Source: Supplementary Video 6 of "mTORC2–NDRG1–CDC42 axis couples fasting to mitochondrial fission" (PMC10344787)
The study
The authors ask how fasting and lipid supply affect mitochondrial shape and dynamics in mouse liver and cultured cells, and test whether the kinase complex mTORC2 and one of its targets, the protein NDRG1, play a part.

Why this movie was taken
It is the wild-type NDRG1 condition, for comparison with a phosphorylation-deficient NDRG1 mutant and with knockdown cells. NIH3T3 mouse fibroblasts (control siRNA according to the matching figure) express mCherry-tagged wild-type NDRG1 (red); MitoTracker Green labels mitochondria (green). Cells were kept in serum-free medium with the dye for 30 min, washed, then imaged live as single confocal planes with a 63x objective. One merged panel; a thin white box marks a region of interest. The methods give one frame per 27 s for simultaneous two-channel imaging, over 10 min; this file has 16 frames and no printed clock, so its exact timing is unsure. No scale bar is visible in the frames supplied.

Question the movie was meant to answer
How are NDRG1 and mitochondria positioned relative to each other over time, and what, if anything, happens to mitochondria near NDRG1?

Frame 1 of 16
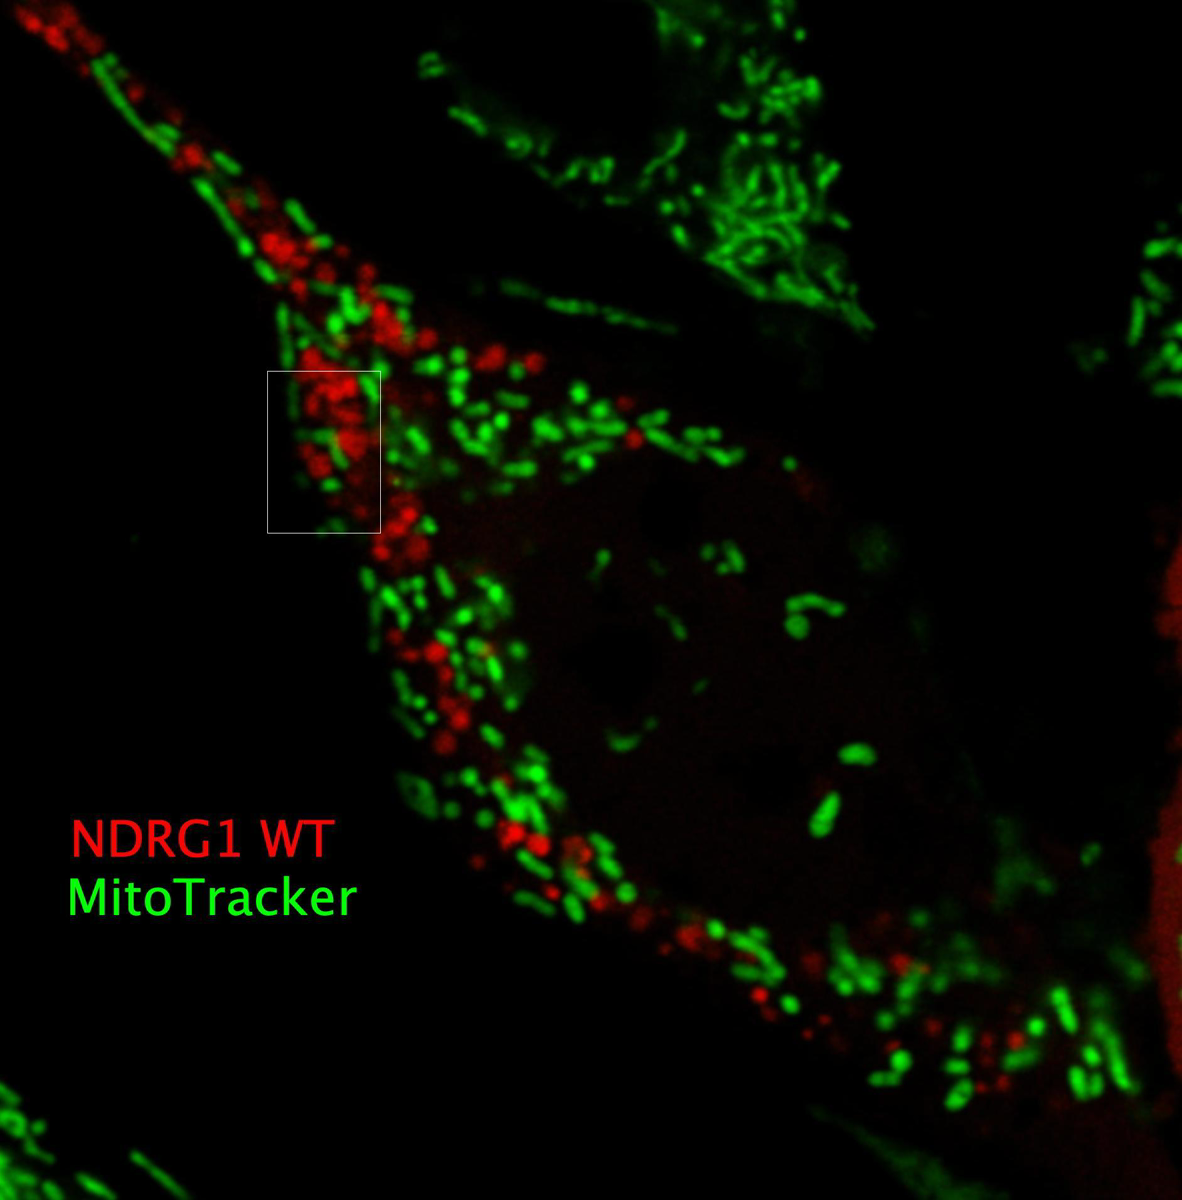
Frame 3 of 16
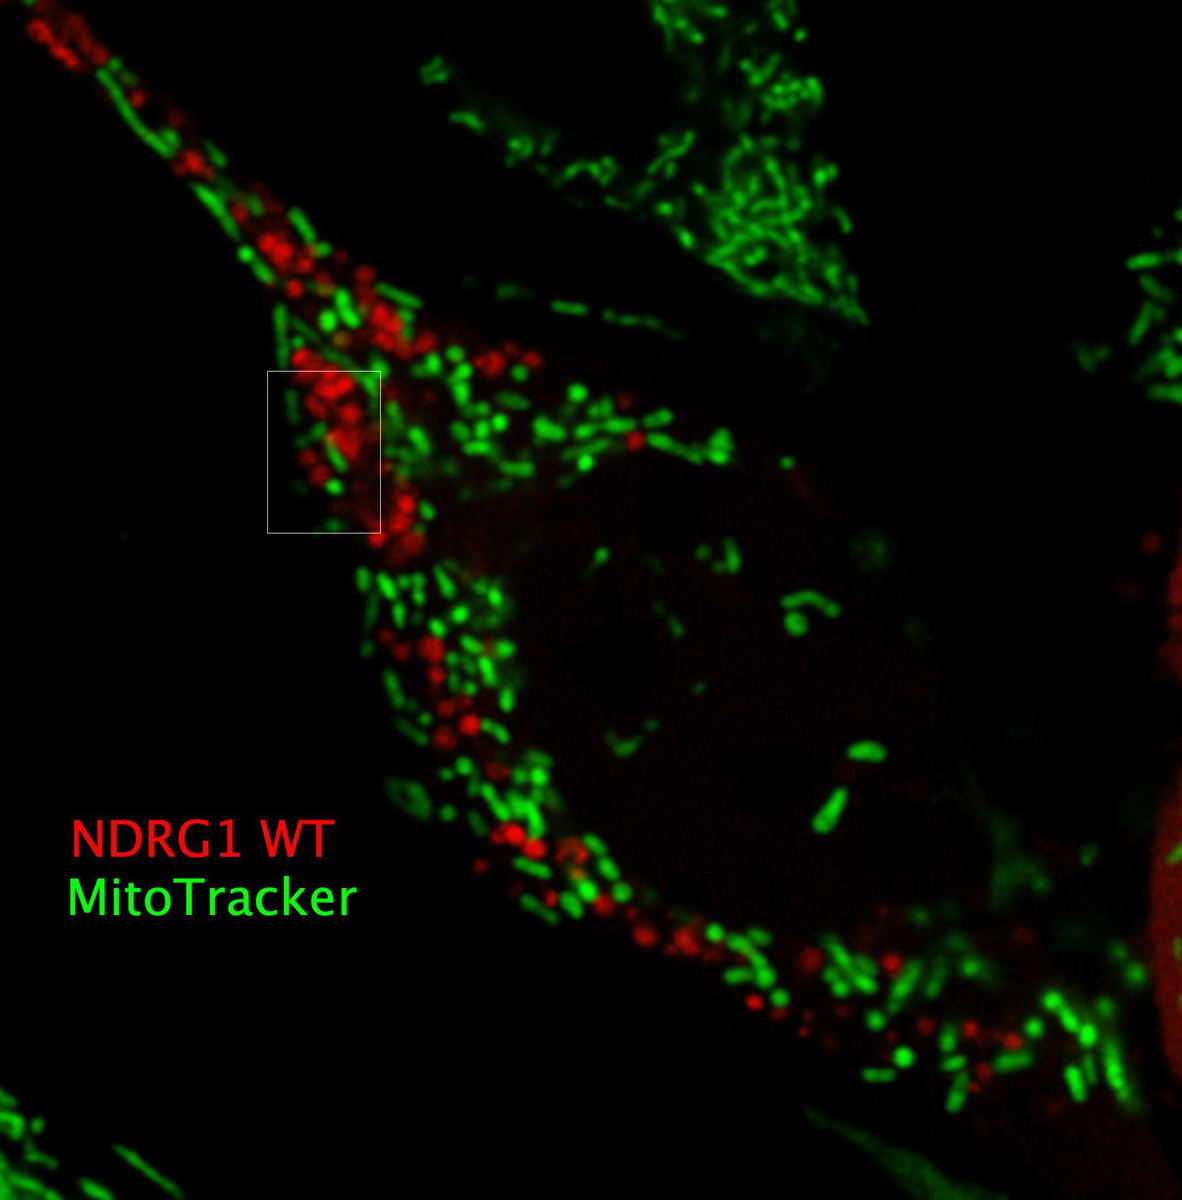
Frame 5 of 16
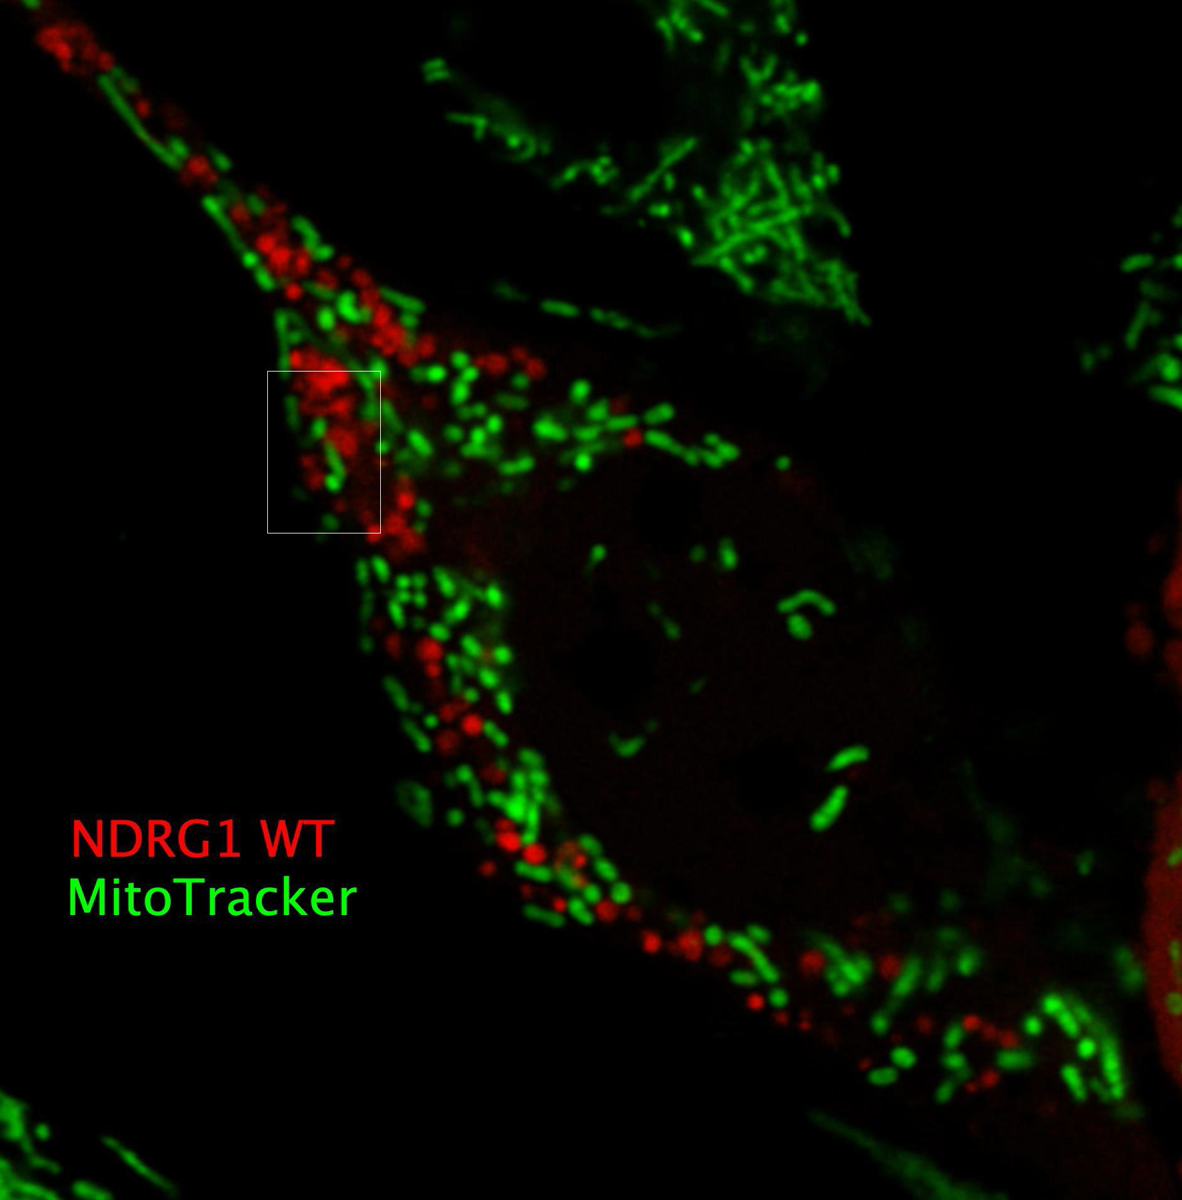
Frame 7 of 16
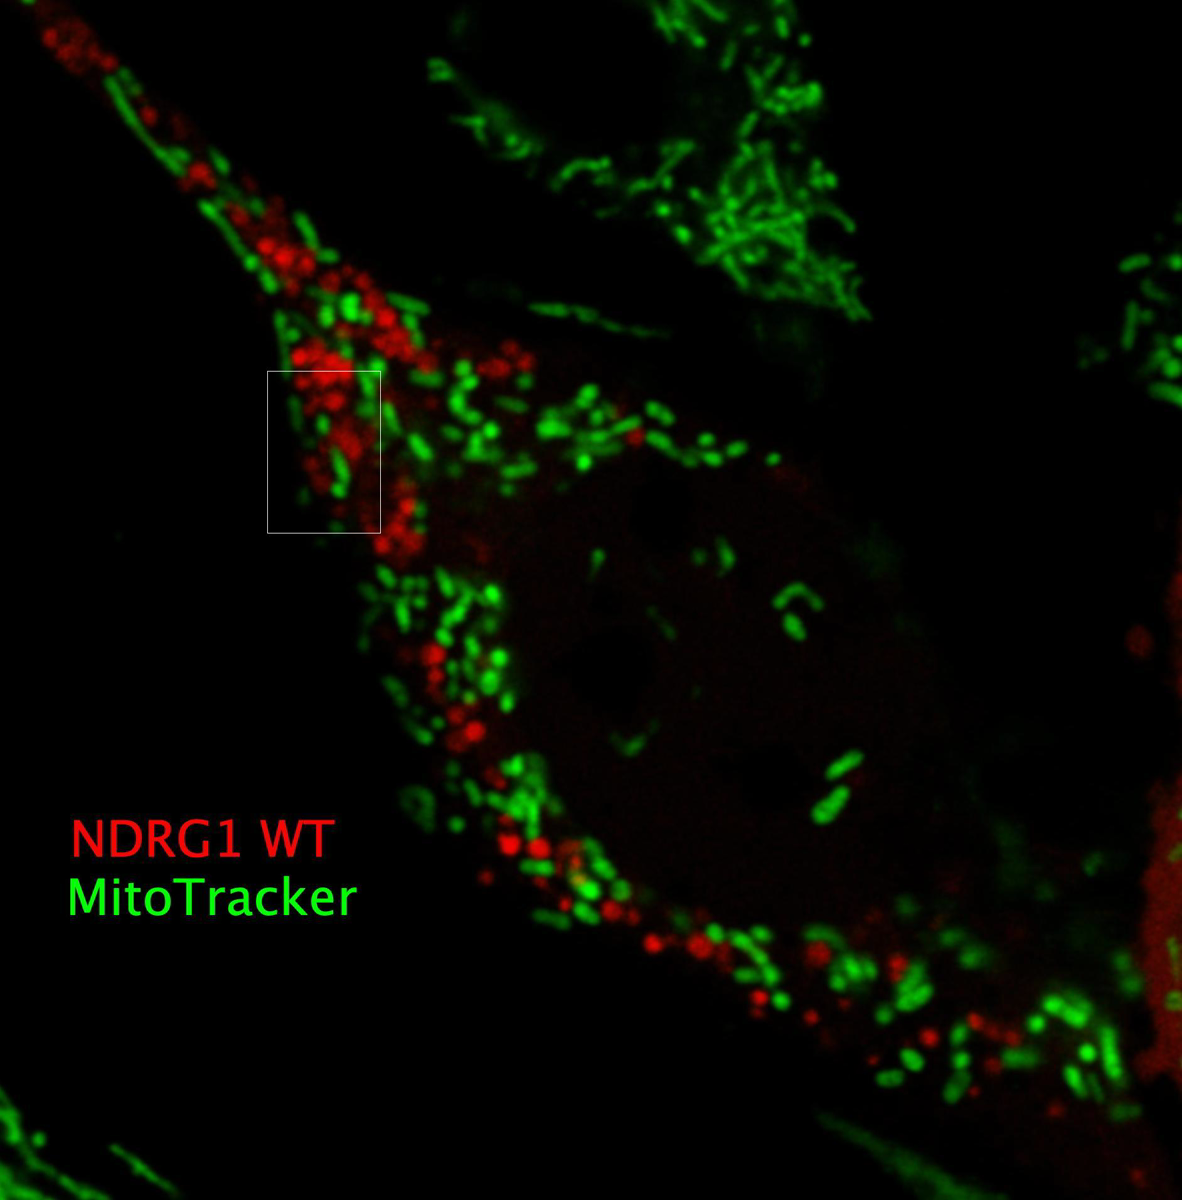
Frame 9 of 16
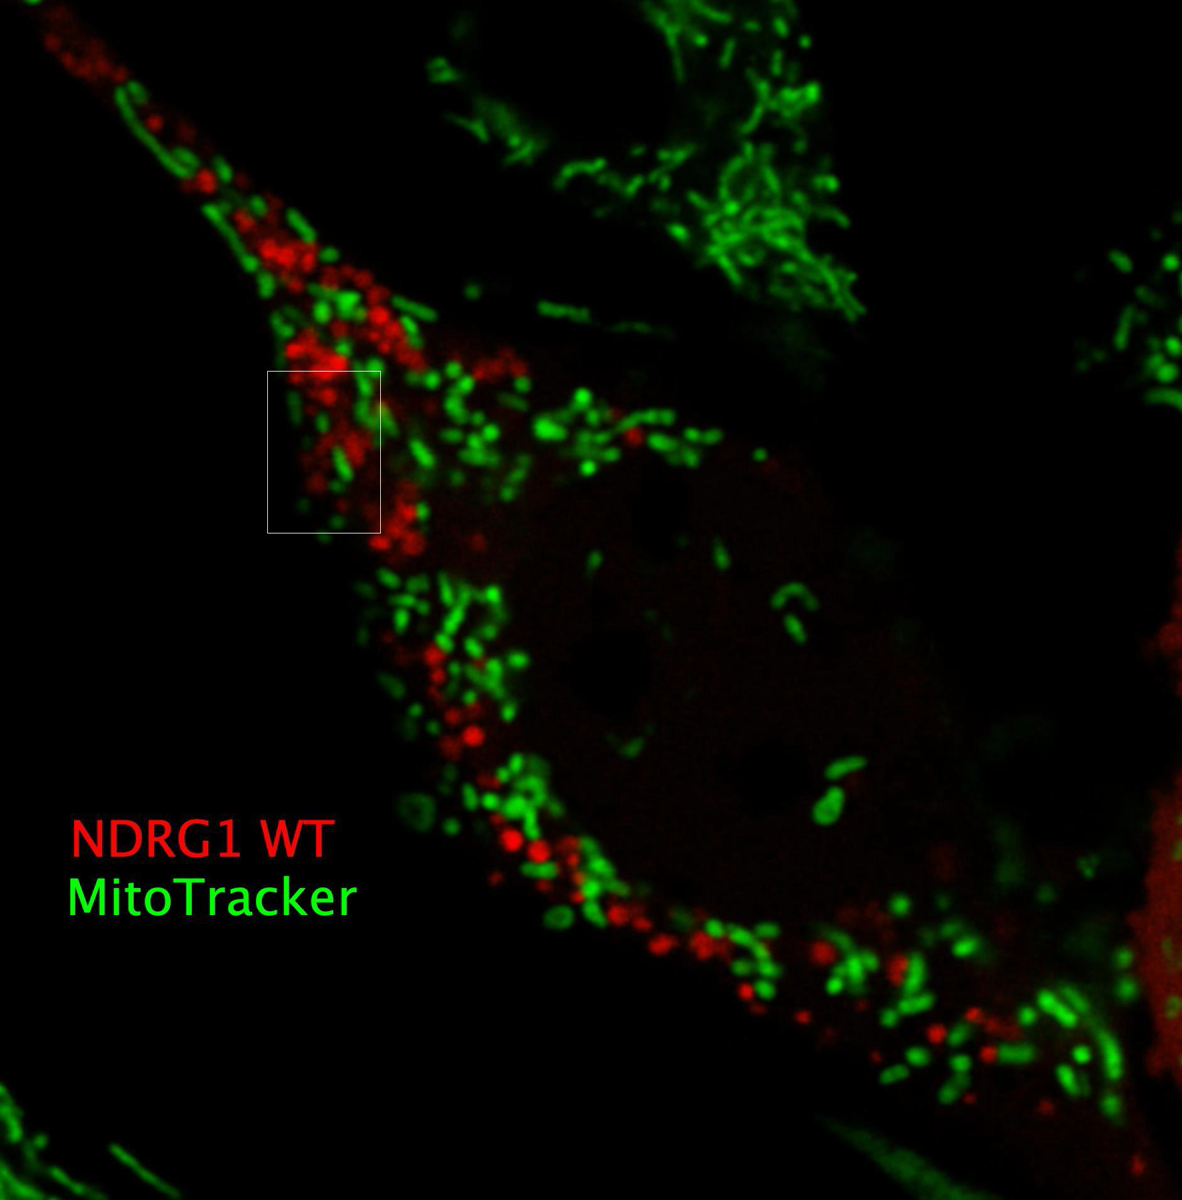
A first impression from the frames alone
A bent mitochondrion narrows in steps and separates where an NDRG1 compartment presses on its bend. Seen: one continuous bent mitochondrion loses signal at its bend over frames 1-5. From frame 6 a dark gap divides it into two pieces that move apart, with NDRG1 beside the narrowing point throughout. The staged thinning of a continuous body is the best division candidate in the movie. Known from other work: organelle contacts can mark mitochondrial division sites. Inference: the NDRG1 compartment may mark or help such a site. The base of the process is so densely packed with NDRG1 that some compartment would lie beside almost any break there.

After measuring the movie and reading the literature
Bent mitochondrion thins and splits beside NDRG1
One bent mitochondrion thins at its bend over about two minutes and separates beside a blob of NDRG1, but this is the very event the source paper displays in its Figure 5a, and the movie does not show that NDRG1 caused it.

The tests needed to give NDRG1 a role here either went against it or could not be run. Candidate separations were no commoner on mitochondria touching NDRG1 (15 in 319 mitochondrion-frames) than on others (36 in 791; p = 0.88). Only 3 of 51 break points lay within 5 px of NDRG1, against 6% of random mitochondrial points, and 9 of 51 within 10 px against 23%. Within each mitochondrion the break leaned slightly towards NDRG1 (rank 0.42, p = 0.06). The screen recovers this event but many of its hits are crossings or focus changes, so it is a weak test. There is no z-stack, DRP1 or ER channel.

What is seen is one event. A bent mitochondrion is continuous in frames 1-2. Signal at its bend then falls to 61, 45, 26 and 5% of the dimmer arm in frames 3-6 and stays low through frame 12. The width across the bridge did not shrink steadily, so this is fading at a fixed point rather than a measured constriction. The upper arm rotates and rounds up. NDRG1 touches the bend throughout. Drift and repeated frames are excluded; the box loses signal later, and a tilted bridge or two abutting mitochondria remain possible. Genuine division is my best reading, about 70%. "Presses" is unsupported: the NDRG1 region barely moves.

The first reader's density warning is fair but overstated: near the process base 16% of mitochondrial points lie within 5 px of NDRG1 and 47% within 10 px.

A round neighbour meets the lower piece in frames 4-9 and then leaves. Whether it fused is unknown.

No opened NDRG1/MitoTracker movie gave a verified repeat (0 of 4). Two siRictor candidates resemble it, though that condition is reported as futile; S336A gave 5 of 14 raw hits near NDRG1, mostly errors on inspection.

The event is already the authors' example. Fig. 5a shows this mitochondrion with arrowheads before and after scission, and the text reports NDRG1 at constrictions culminating in fission about 91 s after contact. The figure marks daughters from 54 s; in the file a clear gap appears only at frame 6, 135 s at the stated rate. The nearest other paper I opened found lysosomes at 43 of 73 and ER at all 73 divisions. Only the timing detail and the neighbour's contact are left, each from one event. Low score.

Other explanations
1. Genuine division, NDRG1 adjacent by chance: about 45%, a sub-case of the best explanation. For: no enrichment in the screen; in the base of the process 16% of mitochondrial points lie within 5 px and 47% within 10 px of red above 60, and 29-42% of this mitochondrion's own length is within 5 px. Against: rank 0.42, p = 0.06; the authors' mutant and knockdown comparisons. The first reader's "almost any break" is too strong for touching contact.
2. Bridge tilted out of the plane, pieces still joined: about 15%. For: single planes, later signal loss in the box. Against: gap lasts 7 frames, pieces bright to frame 8.
3. Two abutting mitochondria coming apart: about 15%. For: resolution does not show the membrane; crossings that mimic splits occur in this movie. Against: nearly even signal through the bend in frames 1-2.
4. Pulling by moving pieces (upper arm rotates, lower piece meets a neighbour): compatible with division, untested.

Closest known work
PMC10344787 (source, opened): same event and same reading; what is left is only the later time of the clear gap and the round neighbour's contact. PMC8429648 (opened): lysosomes at 43 of 73 and ER at 73 of 73 mitochondrial divisions, lysosomes usually after ER; same kind of contact, different marker, with ER imaged. PMC1952073 (abstract only): NDRG1 on recycling endosomes, no mitochondrial division. PMC9314359 (abstract only): induced lysosome contact triggers mitochondrial fission.

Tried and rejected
First split detector missed the target event, so its null result was discarded. The second, at four thresholds, found it at frame 5, (440,328). Results by movie, break points within 5 px of NDRG1 against random points: main 3/51 vs 6%; S336A 5/14 vs 17%; siRictor 1/14 vs 18%; second siCon 1/5 vs 25%; siDnm1l 1/14 vs 9%. Mean rank within mitochondrion: 0.42, 0.52, 0.61, 0.50. siDnm1l separations on touching against other mitochondria: 10/233 vs 4/238, p = 0.11; ranks of those 10 were 0.69, away from NDRG1. Thus the raw S336A count goes the opposite way from the paper, but on inspection those hits were mostly box-line or crowding errors. siRictor look-alikes at (579,738) and (800,826) are unverified. Integrated brightness of rod plus round neighbour rose before contact (69k to 89k, frames 1-3), so it could not test content mixing.

